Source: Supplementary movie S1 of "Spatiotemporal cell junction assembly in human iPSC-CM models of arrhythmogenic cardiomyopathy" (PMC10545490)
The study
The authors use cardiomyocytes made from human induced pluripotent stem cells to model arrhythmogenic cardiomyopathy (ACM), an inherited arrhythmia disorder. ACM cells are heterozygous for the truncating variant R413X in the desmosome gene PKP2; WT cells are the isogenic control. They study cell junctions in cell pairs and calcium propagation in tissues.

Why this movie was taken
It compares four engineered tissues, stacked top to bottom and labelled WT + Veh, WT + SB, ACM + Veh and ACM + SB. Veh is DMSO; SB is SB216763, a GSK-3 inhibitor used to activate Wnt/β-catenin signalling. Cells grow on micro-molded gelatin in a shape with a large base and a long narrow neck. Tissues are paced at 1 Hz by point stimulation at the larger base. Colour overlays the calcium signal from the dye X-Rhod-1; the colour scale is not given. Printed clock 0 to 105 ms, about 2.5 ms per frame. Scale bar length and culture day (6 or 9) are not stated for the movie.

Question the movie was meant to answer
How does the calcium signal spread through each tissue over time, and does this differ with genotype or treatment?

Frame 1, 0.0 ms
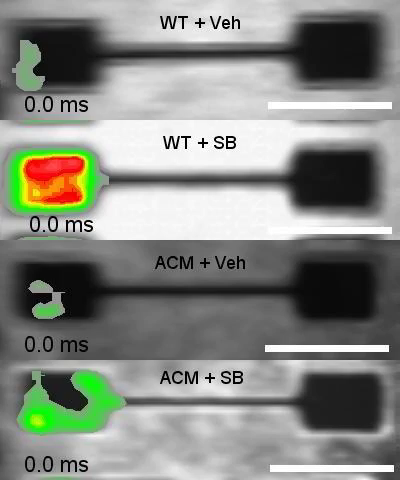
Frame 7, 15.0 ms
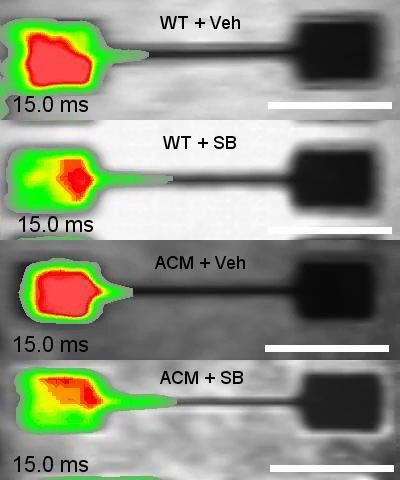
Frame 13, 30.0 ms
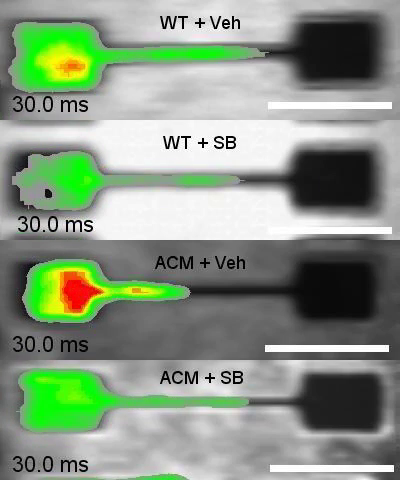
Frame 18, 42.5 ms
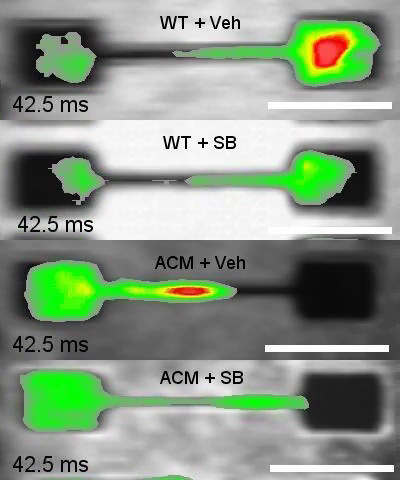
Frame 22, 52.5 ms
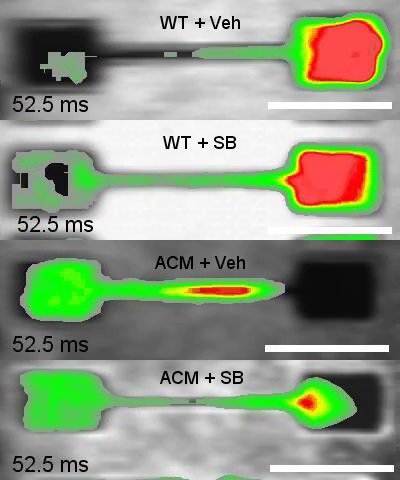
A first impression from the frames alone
SB brings both genotypes to nearly the same intermediate conduction time, slowing WT as well as speeding ACM. Seen: the interval from strongest base signal to strongest pad signal does not depend on where the clock starts. It is about 35 ms in WT + Veh (near 15-17.5 to 50-52.5 ms), 52 ms in WT + SB (near 2.5 to 55), 52 ms in ACM + SB (near 17.5 to 70) and 67 ms in ACM + Veh (near 20 to 87.5). Neck fronts compared over one whole ripple cycle agree: both SB tissues run at roughly 55-60% of the WT + Veh pace and ACM + Veh at a little over 40%. The vehicle genotype gap almost disappears under SB because both sides move. Inference: SB may set a common state of excitability or coupling rather than simply repair the PKP2 defect. GSK-3 inhibition could help junction assembly while lowering sodium current; other work links Wnt/β-catenin activation to reduced Nav1.5 expression. Differences in tissue quality, neck thickness or batch with one tissue per condition could produce the same pattern.

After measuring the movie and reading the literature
Drug rescues mutant conduction; normal-tissue slowing not established
One drug-treated normal tissue in this single-beat movie really was slower than one untreated tissue, but the authors' plot of about nine tissues per group shows that the drug speeds mutant tissue at day 9 without significantly slowing normal tissue.

The question is whether the GSK-3 inhibitor SB216763 brings normal and PKP2-mutant heart tissue to one intermediate conduction time, slowing one and speeding the other.

What could not be tested comes first: there is no second movie, no raw trace, and no current measurement. The movie holds one beat of one tissue per condition, so it cannot show cause.

The reader's ranking is there. From strongest base to strongest pad signal the intervals are 34 ms in untreated WT, 50 in WT+SB, 46 in ACM+SB and 67 in untreated ACM. The coincidence of the two SB tissues is fragile, because the WT+SB base is already lit at clock zero and ACM+SB lights broadly; midpoints give 45 and 56 ms. In the neck, fronts run at 8.3, 5.5, 4.25 and 3.8 px/ms, and the four do not overlap over 21 detection settings. WT+SB is slower than WT+Veh, but the SB necks differ and ACM+SB lies nearer untreated ACM. A 17 ms ripple crosses the tissues. At its estimated size, 6-14% of the neck signal, it rarely if ever turns one common speed into the observed ratio, so this WT+SB tissue probably was slower.

Replicates answer the wider question. Figure 7D plots about nine tissues per group, timed from upstrokes averaged over ten seconds. At day 9 WT is 21.4 cm/s and WT+SB 19.5; the authors report no significant SB effect on WT on either day. ACM rises from 10.7 to 18.1, with 6 of 9 treated tissues above the fastest untreated one (by eye). The WT interval, -7.1 to +3.3 cm/s, excludes the proposed 40-45% slowing. Day 9 convergence is thus towards the normal level.

Several results go the other way. A WT pair as far apart as the movie's is expected in only about one in five draws, 11% if SB did nothing. The WT mean falls on both days; on day 6 both genotypes move inward, not significantly. SB lowers F-actin order, PKP2 protein and membrane plakoglobin in WT cells, though the authors saw no harm in tissues. GSK-3 inhibition lowers sodium current in healthy iPSC cardiomyocytes, whereas SB restores it in ACM models. A modest WT slowing stays open.

Seen: the movie ranking, one slow WT+SB tissue, and published replicates. Inferred: that tissue spread explains it. Interest is low because the source paper already tests the comparison.

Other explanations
1. Real modest WT slowing by SB, hidden by spread (about 15%). For: same direction on both days; in WT, SB lowered F-actin order in cell pairs (0.98 to 0.86, day 9), PKP2 protein (to about 0.7) and membrane plakoglobin, and the Discussion says it mislocalised gap junctions in WT pairs; GSK-3 inhibition lowers sodium current in healthy iPSC-CMs. Against: 0 of 2 days significant; membrane CX43 not lowered in WT+SB; authors saw no deleterious effect in tissues.
2. SB sets one common intermediate conduction state (about 4%). For: SB means close at day 9 (p=0.54); day 6 pattern above; cell-pair Z-disc presence also converges (0.25 and 0.26 at day 9, WT change not starred). Against: at day 9 the shared level is near control, not midway; movie necks and Fig 7C separate the two SB tissues; closeness does not prove equality.
3. Ripple or display artefact as the main cause of the WT difference (about 5%, may overlap the best explanation). For: visible ripple, base truncated at clock 0, WT+Veh estimate threshold-dependent. Against: common-speed simulation at the estimated ripple. The peak-interval coincidence of the SB tissues, by contrast, is fragile for these reasons.

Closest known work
Nearest: PMC10545490 (source; opened): same tissues and comparison in replicates. Left as new from the movie: nothing beyond one slow WT+SB tissue.
PMC10209518 (opened): CHIR-99021 lowers SCN5A, Nav1.5 and sodium current in healthy iPSC-CMs, and cites Li et al. 2022 for Nav1.5 fall in healthy human heart slices with SB216763. Same proposed mechanism; no PKP2 tissue or calcium-wave comparison.
PMC9626903 (Li et al. 2022; tried, unavailable): known only through citations.
PMC11885336 (review, opened): says Wnt activation lowers Nav1.5, Cx43 and conduction velocity in experimental models, while SB216763 restores Nav1.5/sodium current and Cx43 in ACM models, and conduction velocity in rat ACM cells. Opposite effects in different starting states are already described.
PMC11784517 (not opened; abstract): GSK-3 inhibition with insulin inhibits hiPSC-CM maturation.

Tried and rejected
Peak interval as conduction time: rejected, SB bases have broad or truncated peaks. First front tracking failed in ACM+SB (wrong neck row); redone. Ripple as sole cause of WT+SB slowness: proposed in my first draft, then made unlikely by the common-speed simulation. "Such a gap arises readily by sampling": narrowed to about one pair in five. Raw calcium recovery: impossible from a clipped overlay; the short active band suggests an upstroke-like signal (inference). Absolute cm/s: scale bar length unstated. Searches of the literature gave little directly relevant.

